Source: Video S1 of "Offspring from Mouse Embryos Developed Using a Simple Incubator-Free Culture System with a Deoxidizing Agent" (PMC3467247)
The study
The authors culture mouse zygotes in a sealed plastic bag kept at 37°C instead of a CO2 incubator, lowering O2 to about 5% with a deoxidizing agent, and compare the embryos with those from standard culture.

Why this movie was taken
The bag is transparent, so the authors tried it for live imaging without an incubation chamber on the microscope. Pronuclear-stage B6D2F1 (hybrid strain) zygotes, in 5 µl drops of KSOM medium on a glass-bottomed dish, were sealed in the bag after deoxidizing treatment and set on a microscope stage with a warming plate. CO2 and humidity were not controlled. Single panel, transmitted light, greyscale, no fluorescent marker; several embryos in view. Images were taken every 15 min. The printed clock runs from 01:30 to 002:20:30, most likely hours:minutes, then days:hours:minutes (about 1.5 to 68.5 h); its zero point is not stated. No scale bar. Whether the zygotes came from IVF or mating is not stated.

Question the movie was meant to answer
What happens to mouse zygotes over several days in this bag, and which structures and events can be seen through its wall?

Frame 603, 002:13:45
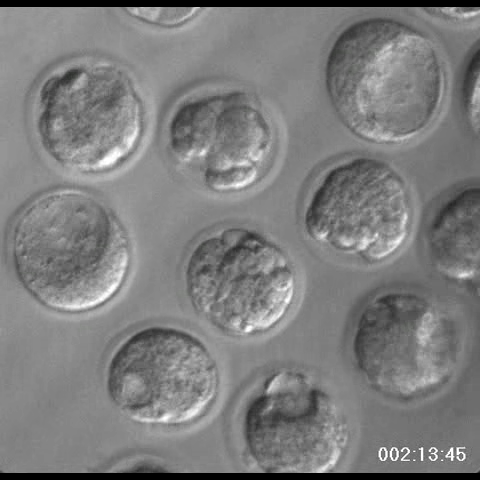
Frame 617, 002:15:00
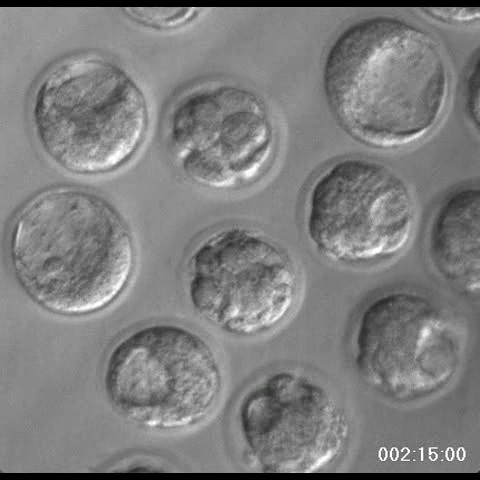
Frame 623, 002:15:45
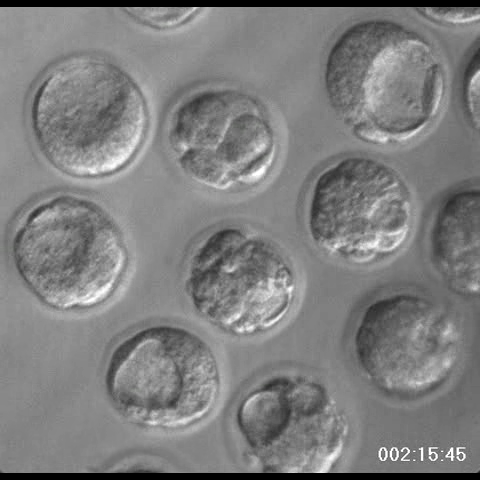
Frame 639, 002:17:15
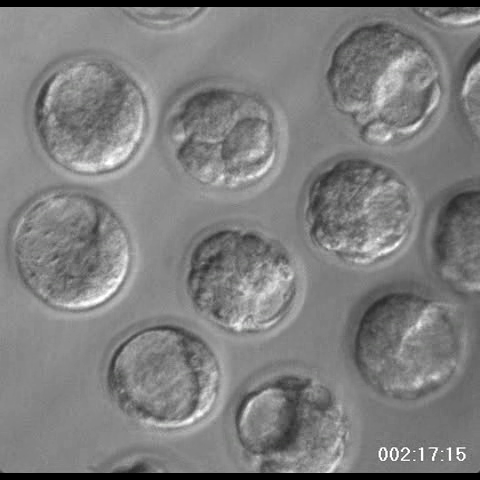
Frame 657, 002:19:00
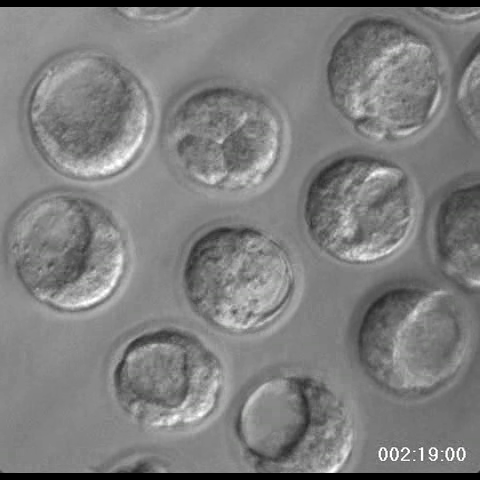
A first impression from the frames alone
A cavity grows to most of the embryo's width while the embryo barely enlarges, then becomes angular. Seen: a small round pocket at 002:13:45 becomes a wedge at 15:00-15:45 and spans most of the embryo at 17:15, with little change in the outer outline. After the loss at about 17:30 it is nearly square-cornered at 19:00. Inference: if all incoming fluid came from outside, the embryo should swell, so either it expands along the line of sight, it rotates to show the cavity face on, or cell volume or intracellular fluid is transferred into the lumen. Corners suggest that individual wall cells or the inner mass pull unevenly on a lumen at low pressure.

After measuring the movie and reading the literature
Blastocyst cavity widens more than its embryo swells
In one mouse embryo the new fluid cavity comes to span about 86% of the embryo's width while the outline grows about 15% in area, and a single flat view cannot say whether the cavity is flattened, the embryo grew in depth, or its cells gave up fluid.

As a compact mouse embryo becomes a blastocyst, fluid collects in a cavity and the embryo usually swells. The first reader saw an embryo whose cavity took over the interior with little swelling, and asked whether the fluid came from its own cells. No depth was recorded, so that question cannot be settled here.

What is seen is one embryo. A pocket appears at the left edge at frames 601-603 and grows through a wedge to nearly the whole width at 639. The cavity goes from 34% to 86% of the embryo's width. The embryo enlarges too: its outline gains 15% in area over a baseline that varies by 1%. The mismatch lies in the last 90 minutes, when cavity area rises by two thirds and the outline by 2%.

Up to frame 619 a nearly round cavity fits the added volume. At 639 it would have to be only 0.31 as deep as wide. A flat cap of that kind is geometrically possible and would need 15% of the embryo, against 19% added. But the one neighbour whose cavity was traced, seen from the side, is not flat: its axis ratio is 0.79-0.90 while growing, and its budget nearly closes at frames 609-613. After the leak the problem is sharper. The outline falls 13% in one interval, to baseline, yet the cavity keeps about 70-80% of the width. Some volume is therefore missing from the view. Growth in depth, or fluid from cells or the gaps between them, could supply it. Secreted vesicles are a published source of mouse cavity fluid. I put ordinary expansion with a flattened cavity at about 55% and a substantial cellular contribution at about 25%.

A roll of the embryo is unlikely. Rim features hold their place during the fast widening, and image flow sums to only 4-5 pixels, although the same test detects the later contraction. A sudden turn between images could still be missed.

The angular outline at 657 is real. But the cavity was more pointed before the leak, at 617-621 (turning 97-103 against 78 degrees), so low pressure is not needed to explain corners. Their cause is untested. Pressure and lumen shape are already discussed for other epithelia and the blastocyst.

The source paper uses the movie only to show that development can be watched through the bag; Figs 1-4 plot nothing on cavity size. The finding is a known process with an open volume budget in one embryo.

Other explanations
1) Fluid or volume passing from cells (or from gaps between cells already inside the baseline outline) into the lumen as a substantial source: about 25%. For: flatness needed after 623 and after the leak exceeds that in the side-on neighbour; vesicle release into mouse cavities is published (PMC6912163). Against: no cell volume measured; budget closes to 619 without it. 2) Growth along the optical axis as the main cause: about 10%; untested. 3) Roll of the embryo bringing the cavity face-on: about 5%. Rim step correlations about 0.7-0.9 with at most 2 deg steps during 623-639 (about 20 deg in-plane drift earlier); optical flow over 623-639 sums to only about 4.5 px at the centre and about 4.4 px in the right cell mass, while the same flow catches the contraction at 639-641 (-4.7 px). A sudden large roll between images could escape flow. 4) Tracing or focus artefact: about 5%; outline SD 1%. Separate claim, corners caused by low pressure: not supported; pressure not measured.

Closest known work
Nearest: PMC6912163 (Ryan et al. 2019, opened in passages): mouse blastocyst cavities are partly derived from cytoplasmic vesicles secreted between cells, with ATP1 as the main driver; lumen and total volumes segmented in 3D. Same process and same idea of an intracellular source; differs in having 3D data; the passages read do not treat a 2D mismatch or shape after a leak. Left as new: only one embryo's unexplained 2D budget after frame 623. PMC8460836 (opened in passages): low pressure and large apical area give irregular lumens in MDCK spheroids, high pressure round ones as in blastocyst; covers the corner idea. Abstracts only: PMC8445475 (lumen coarsening), PMC6993169 and PMC10546075 (human blastocyst collapse).

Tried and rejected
Wrong neighbour centres, redone; those curves remain rough (zona caught, top right after 659 and top left at 671 outgrow the band), so they are not used as counts. Top-right control: new-volume fraction against sphere-equivalent cavity 0.19/0.16, 0.33/0.21, 0.37/0.27 at 583-599, 0.32/0.38 at 603, 0.37/0.41 and 0.39/0.44 at 609-613: outline growth first exceeds, then nearly matches the cavity; its 603 outline differs between checks (12526, 11177). Lower-left at 603-609 also gains more than the cavity shows (needed depth/width 2.2 and 1.6). Low-pressure corners rejected. Roll tested twice and not seen. My first version gave 75% to the flat cavity; lowered after the axis-ratio check. Searches 17, 19, 25 gave nothing closer.

